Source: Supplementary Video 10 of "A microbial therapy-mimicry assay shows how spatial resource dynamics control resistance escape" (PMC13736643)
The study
The authors grow colonies on agar from single, engineered budding yeast cells (Saccharomyces cerevisiae, strain yNA16) to mimic treatment of a dense population in which resistant mutants keep arising. Founder-type cells are built to divide at 30 °C and arrest at 35 °C; a random, irreversible recombinase switch makes a cell able to divide at 35 °C and changes its fluorescence colour. Raising the temperature to 35 °C is the 'treatment'.

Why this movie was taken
It is an example colony from a comparison of treatment schedules, here repeated cycles of 4 h treatment on and 18 h off. Single panel, widefield fluorescence time-lapse. Blue: sensitive (unswitched) cells; yellow: resistant (switched) cells; both are display colours. The outline around the frame turns grey to indicate treatment state. One image every 30 min; printed clock is hours:minutes, 00:00 to 146:00, with imaging normally starting about 24 h after seeding. Scale bar 1 mm.

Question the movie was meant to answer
How do the colony as a whole and any resistant cells in it change in size and position over time under this schedule?

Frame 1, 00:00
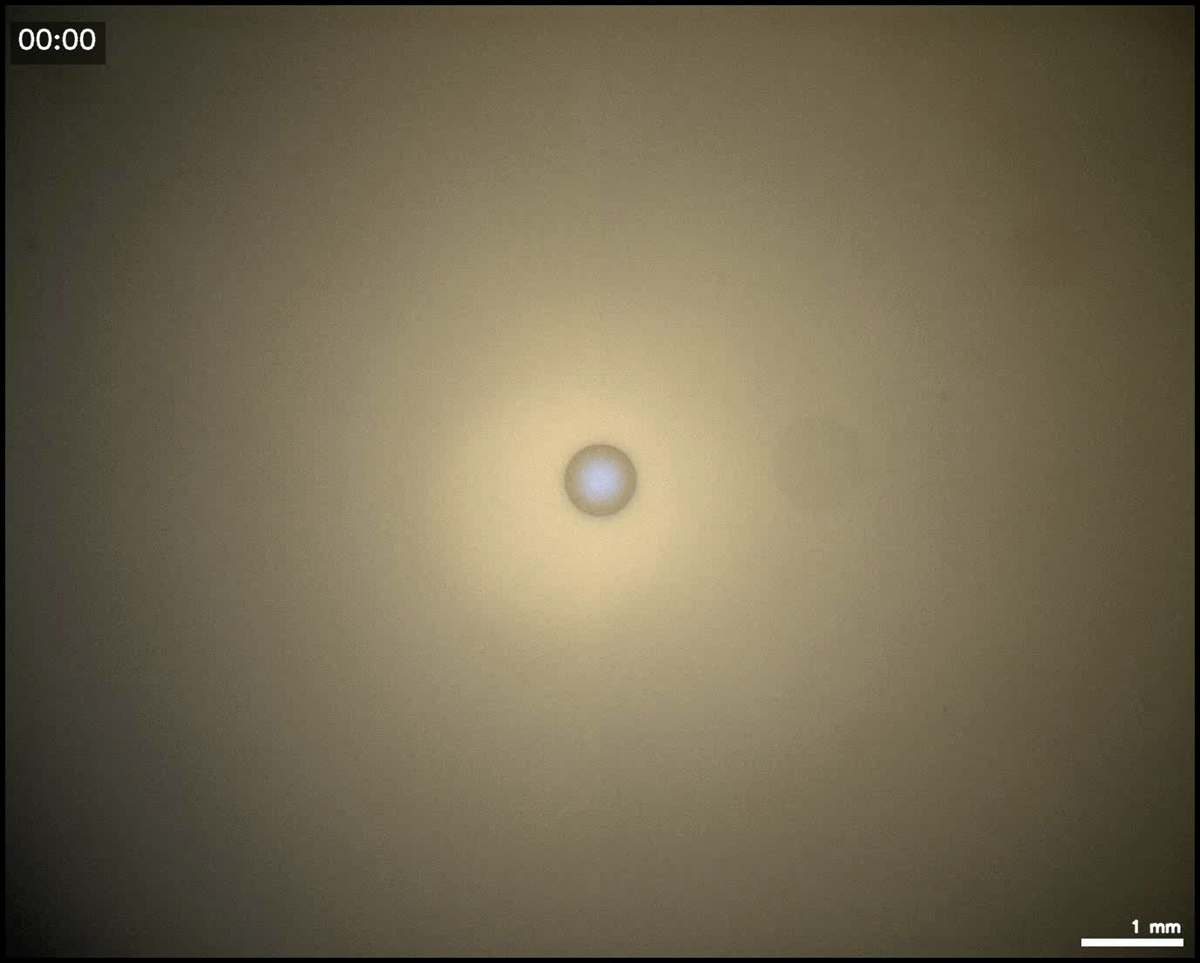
Each colony here is a clone descended from one engineered budding yeast cell, feeding on nutrients that diffuse up through the agar. Daughter cells of this non-motile yeast stay where budding leaves them and push on their neighbours. In yeast colonies generally, crowding and nutrient depletion come to confine most growth that widens the colony to a band near the rim, so a lineage's position largely decides its future. Sensitive cells divide at 30 °C and arrest at 35 °C; a rare, irreversible recombinase switch lets a cell divide at 35 °C and exchanges its sensitive-cell reporter for the resistant-cell one. Cycles of 4 h at 35 °C and 18 h at 30 °C will test whether brief arrests slow the sensitive majority enough to free switched cells, or whether sensitive cells keep them crowded in.

The colony is now small, round and smooth-edged, about 0.7 mm across, as expected from roughly even outward growth, probably after about a day. The sensitive-cell reporter is strongest in the middle, probably because the cell layer is thickest there. No resistant sector is visible, though a few switched cells could be hidden, since the surrounding glow in the resistant channel is background from the agar, not cells. The outline is not grey, so treatment appears to be off.

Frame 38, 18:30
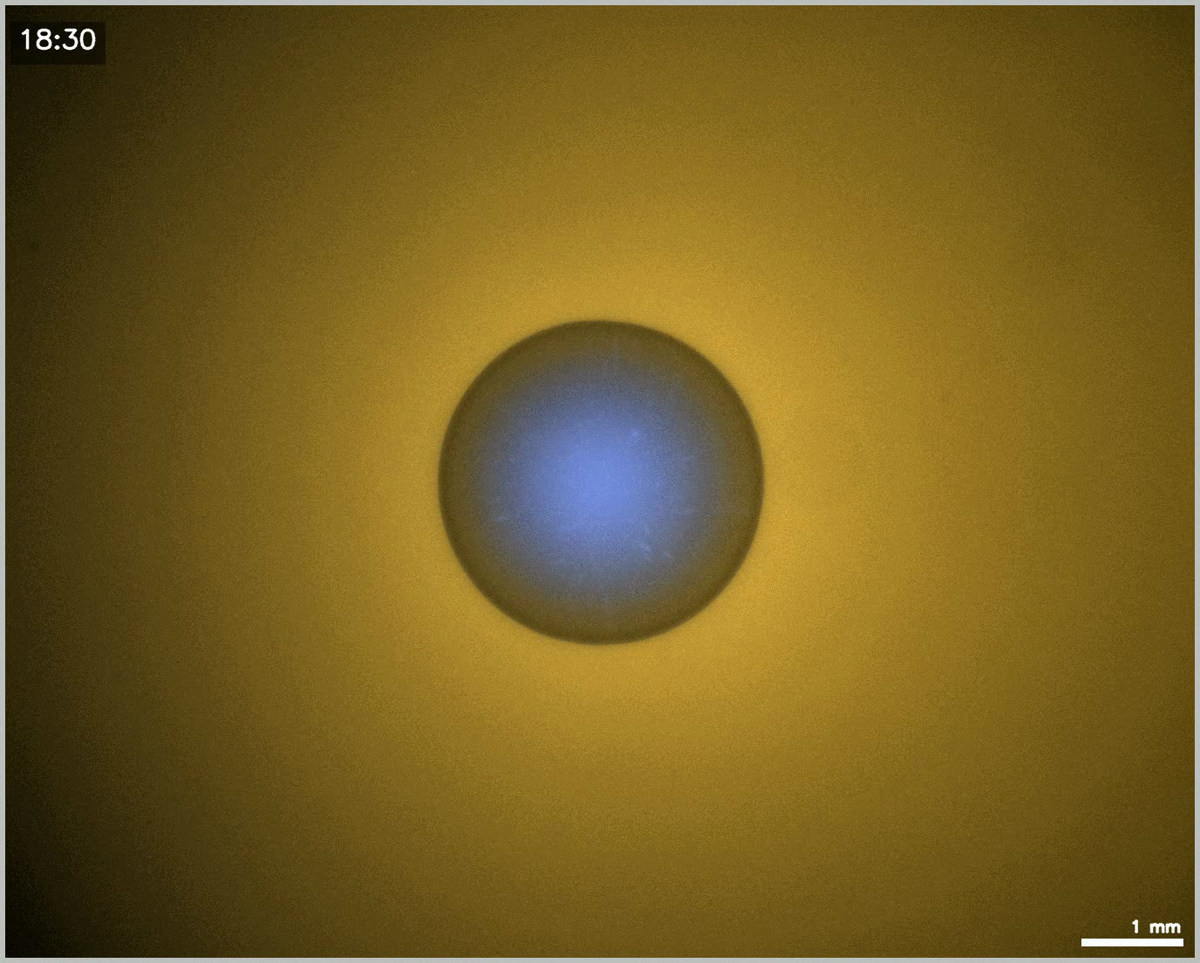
The sensitive clone has been dividing freely at 30 °C, widening evenly from about 0.7 to 3.2 mm. Its radius advances almost steadily, roughly 0.06–0.075 mm per hour. That is what a growing rim of fixed width would give; division throughout the colony would make the edge accelerate. Small bright marks in the interior, some drawn out radially, support this: once visible, they barely move while the rim advances far beyond them. Cells behind the front are therefore hardly pushed outward, though they may still divide and thicken the colony. The marks are bright in the sensitive-cell channel, so they are probably small bright lineages or dead, autofluorescent cells rather than resistant clones.

The sensitive-cell reporter fades toward the rim, probably because the layer there is thinner and new cells carry less matured fluorophore. No resistant sector is visible, and the edge is smooth. The outline has now turned grey: the first treatment has begun, too recently for this frame to show whether the front slows.

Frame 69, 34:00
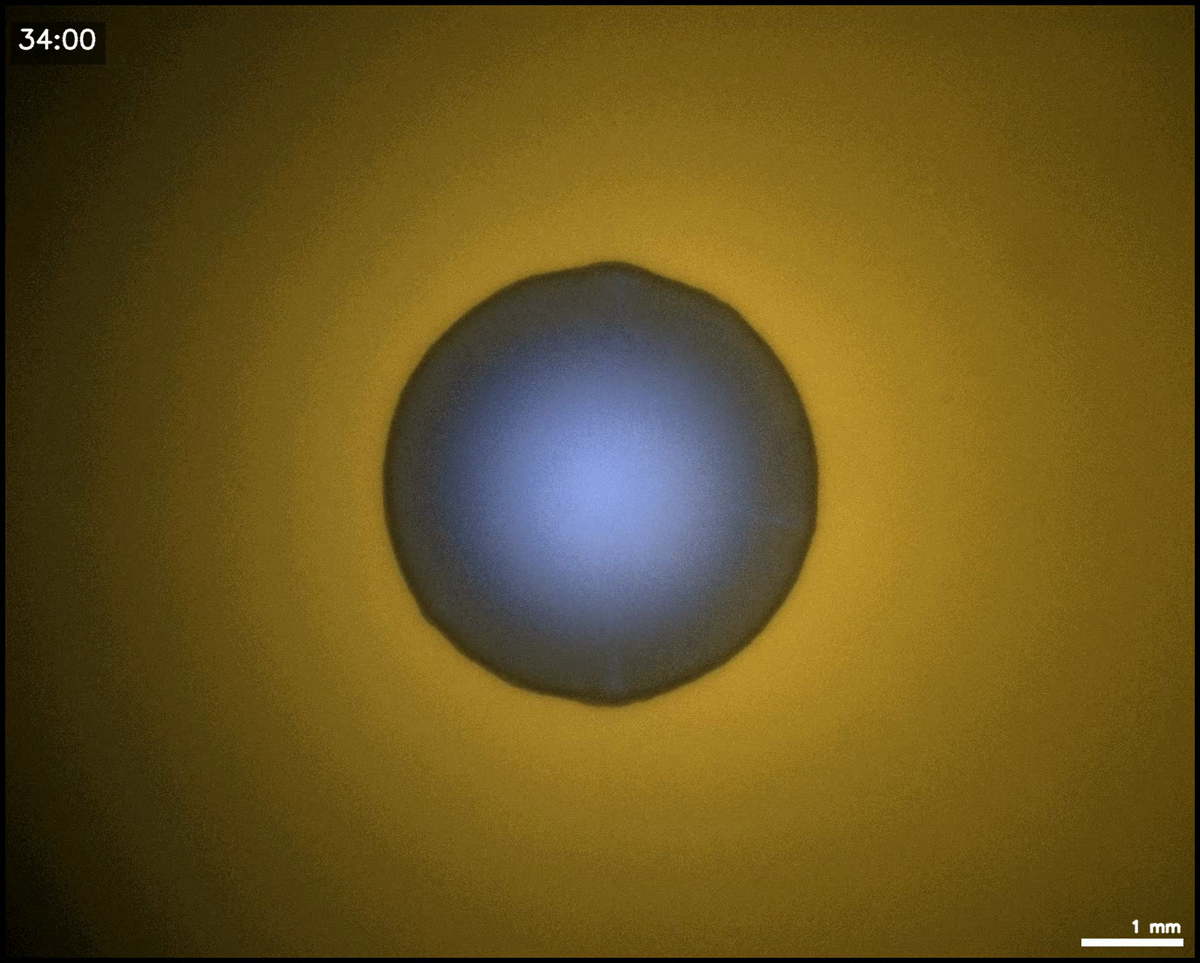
The sensitive front responded to the first treatment with a long lag, and as a whole it is still slow. Its radius advanced about 0.07 mm per hour through most of the pulse, fell to about 0.035 within two to three hours of the return to 30 °C, and has stayed near 0.02 from 26:00 until now. Cells probably need time to lose the division function and reach their arrest point, and a similar or longer time to rebuild it, so 4 h of treatment costs the front far more than 4 h of growth. Nutrient depletion is an unlikely cause: an untreated colony in the same study still advances about 0.055 mm per hour at this age and size.

From about 29:00 the smooth rim develops shallow bulges, at most 0.06 mm high, probably where patches of cells resumed division first or never fully stopped. Faint sensitive-reporter streaks run into the two most obvious ones, and no resistant sector is visible, so early-recovering sensitive lineages seem likelier than switched clones. Behind the front, the sensitive reporter brightens and spreads, consistent with interior thickening or with cells accumulating fluorophore while division is slow.

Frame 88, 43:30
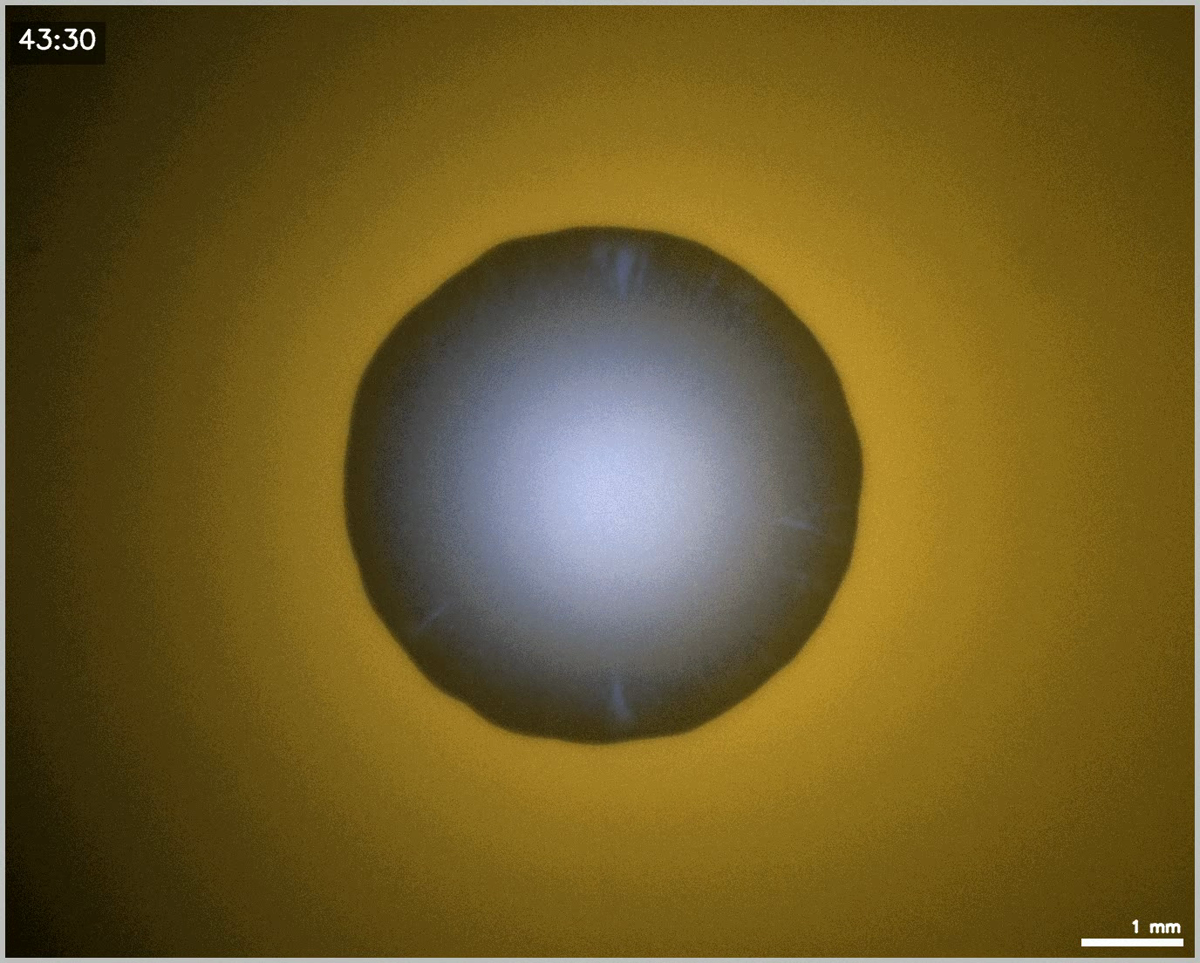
The sensitive front has regained most of its growth, and the second treatment has not yet slowed it. The radius advanced only about 0.02 mm per hour at 34:00, then steadily faster, reaching about 0.05 at 40:00 and 0.055 during the pulse, and the colony has gone from 4.3 to 5.1 mm across. Treatment began at 40:00, yet the rim kept or slightly raised its pace for over three hours, as in the first pulse. This supports a slow loss of division function, though the pre-treatment rate has not returned.

The bulges have broadened rather than pulled ahead, so neighbouring cells probably resumed division and caught up. Sensitive-reporter streaks have brightened near where the rim stood during recovery, and a new one appeared at the lower-left rim; they probably record lineages that restarted early and have since accumulated reporter.

Signal in the resistant channel also rises across the centre, mainly after 40:30. With no sectors, this is ambiguous: scattered switched cells, or autofluorescence from thick, ageing layers.

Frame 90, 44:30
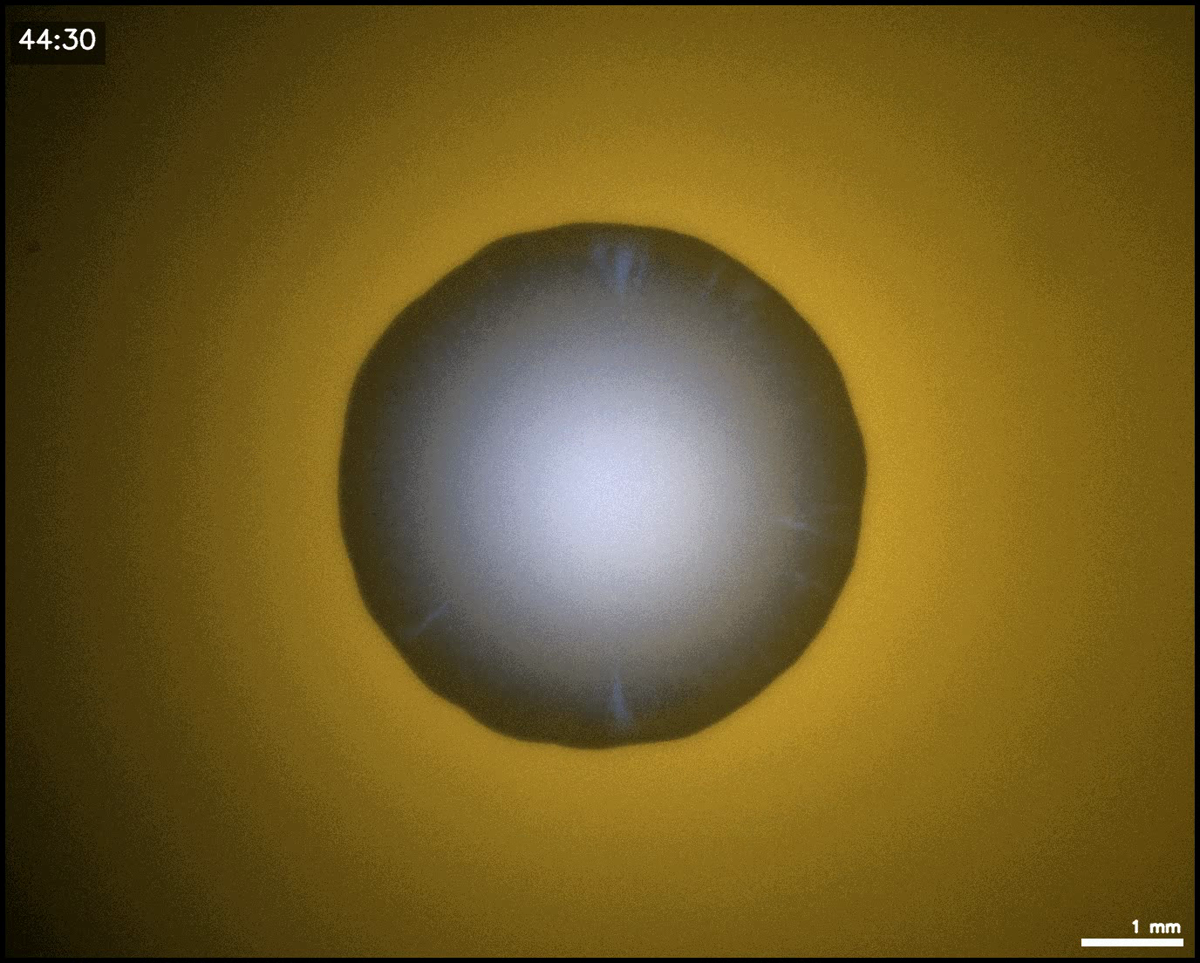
The sensitive front carries on dividing right through the end of its second treatment: the rim has moved out about 0.04 mm in an hour, taking the colony from roughly 5.1 to 5.15 mm across, close to its earlier pace. The outline is no longer grey, so 30 °C has just returned. If the first pulse is a guide, the cost will come later, as rim cells that lost their division function during the warm hours reach arrest while already back in permissive conditions.

Signal in the resistant channel rises further across the centre and surrounding interior, diffusely and without clonal patches. A rise this broad within an hour, probably less than one yeast division on agar, is too fast to be switched cells multiplying. Autofluorescence or reporter accumulation in existing cells remains possible, but brief fogging around 44:00 scattered light, so part may be optical. No resistant cells are visibly gaining ground at the rim.

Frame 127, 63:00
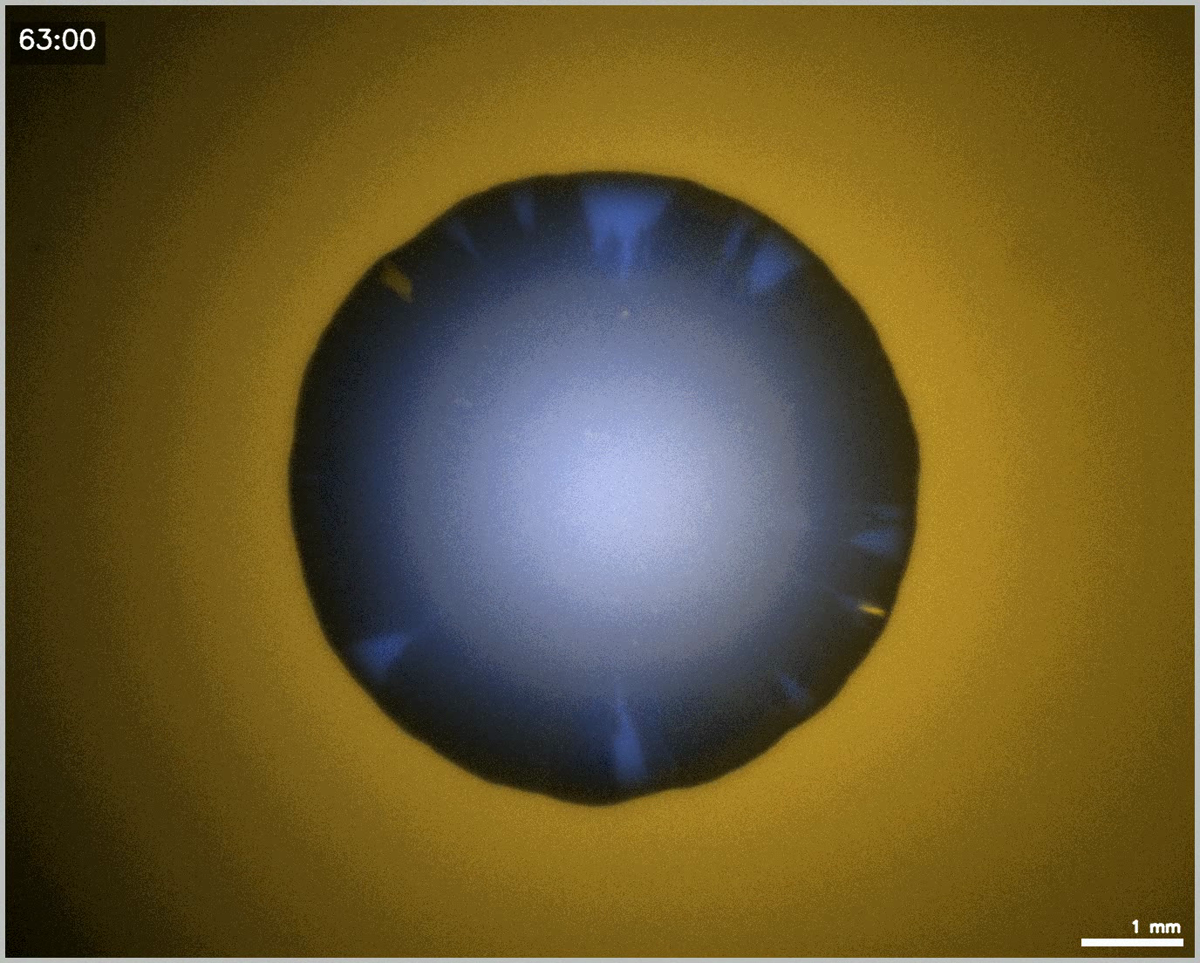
The sensitive front slowed after the second pulse, and small resistant clones became visible at the rim. Its radial advance fell from about 0.045 mm per hour at the pulse's end to 0.025 by 48:00, lingered at 0.015–0.02 until 57:00, then recovered to about 0.04, taking the colony to 6.2 mm. The delayed cost of treatment thus repeats, starting within about two hours of the return to 30 °C and as deep as the first; the third pulse has just begun.

Two clones carrying the switched reporter emerged between about 50:00 and 54:00, during this slowdown, and have brightened into short radial streaks. They probably switched earlier and gained enough cells while their neighbours lagged. Neither leads the front; their visible tips lie at or just behind it, so recovering sensitive cells may still overtake them.

Bright sensitive-reporter streaks have fanned into wedges occupying larger angles. Their brightness therefore seems inherited. The rim ahead of several gained about 0.05 mm on the average rim during the lag, so these lineages probably restart earlier or arrest less completely.

The diffuse central resistant-channel signal fell back by 48:00. A loss that fast argues against switched cells having multiplied there.

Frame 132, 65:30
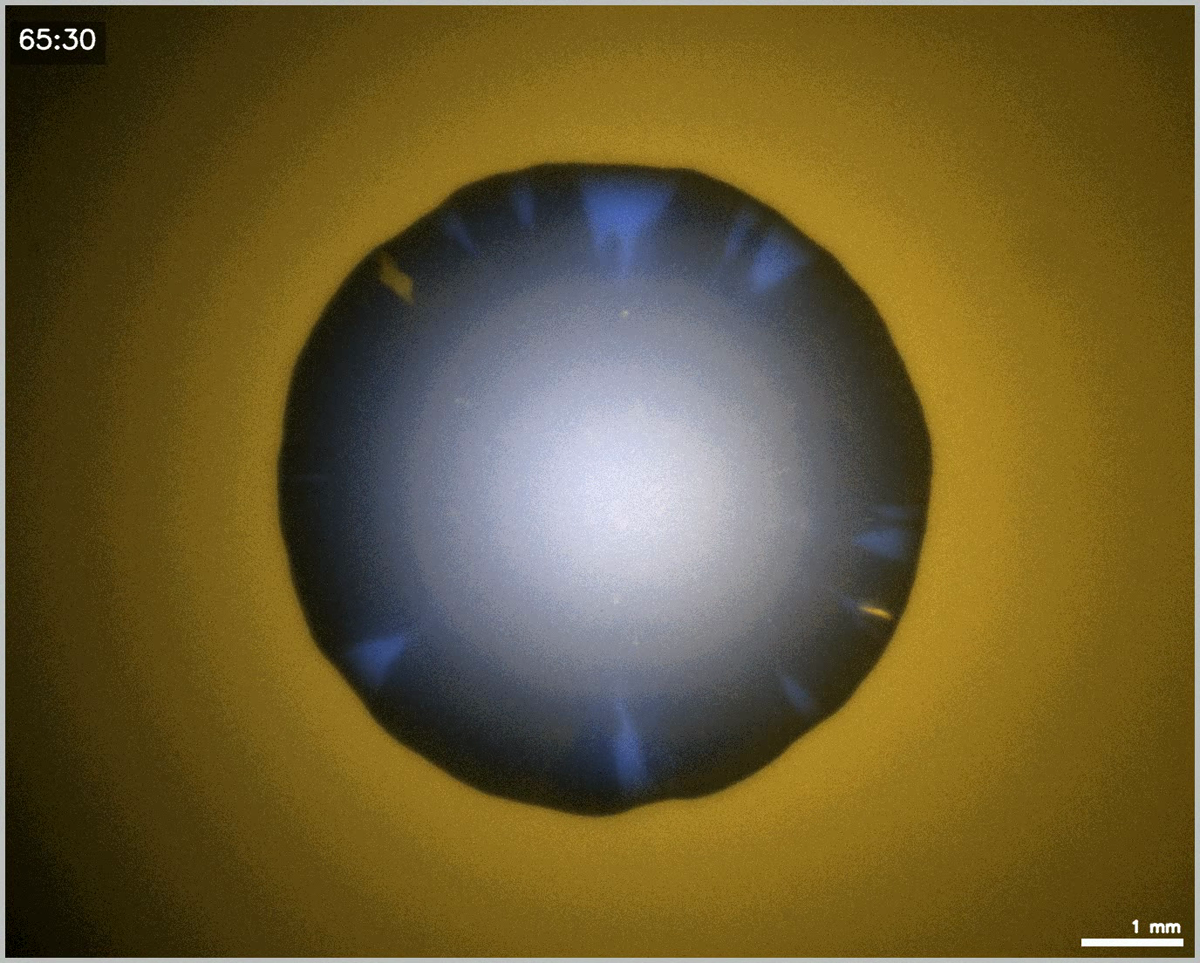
The sensitive front is again dividing through treatment: with the third pulse now about three and a half hours old, the rim still advances about 0.045 mm per hour, widening the colony from 6.2 to 6.4 mm. Cells made at 30 °C probably still carry enough division function to keep cycling, so this pulse gives resistant cells little immediate advantage.

Both resistant clones brighten and lengthen slightly, roughly in step with the rim, but stay narrow and just behind it. They are surviving near the growing band without yet expanding sideways at their neighbours' expense. The bright sensitive lineages persist as wedges, and the lower-right one lengthens.

Resistant-channel signal again climbs smoothly across the centre. The rise recurs with warming, here without obvious fog. Its breadth and the reversal of the previous one argue against switched cells multiplying; temperature-dependent optics or a reversible metabolic change in autofluorescence are likelier.

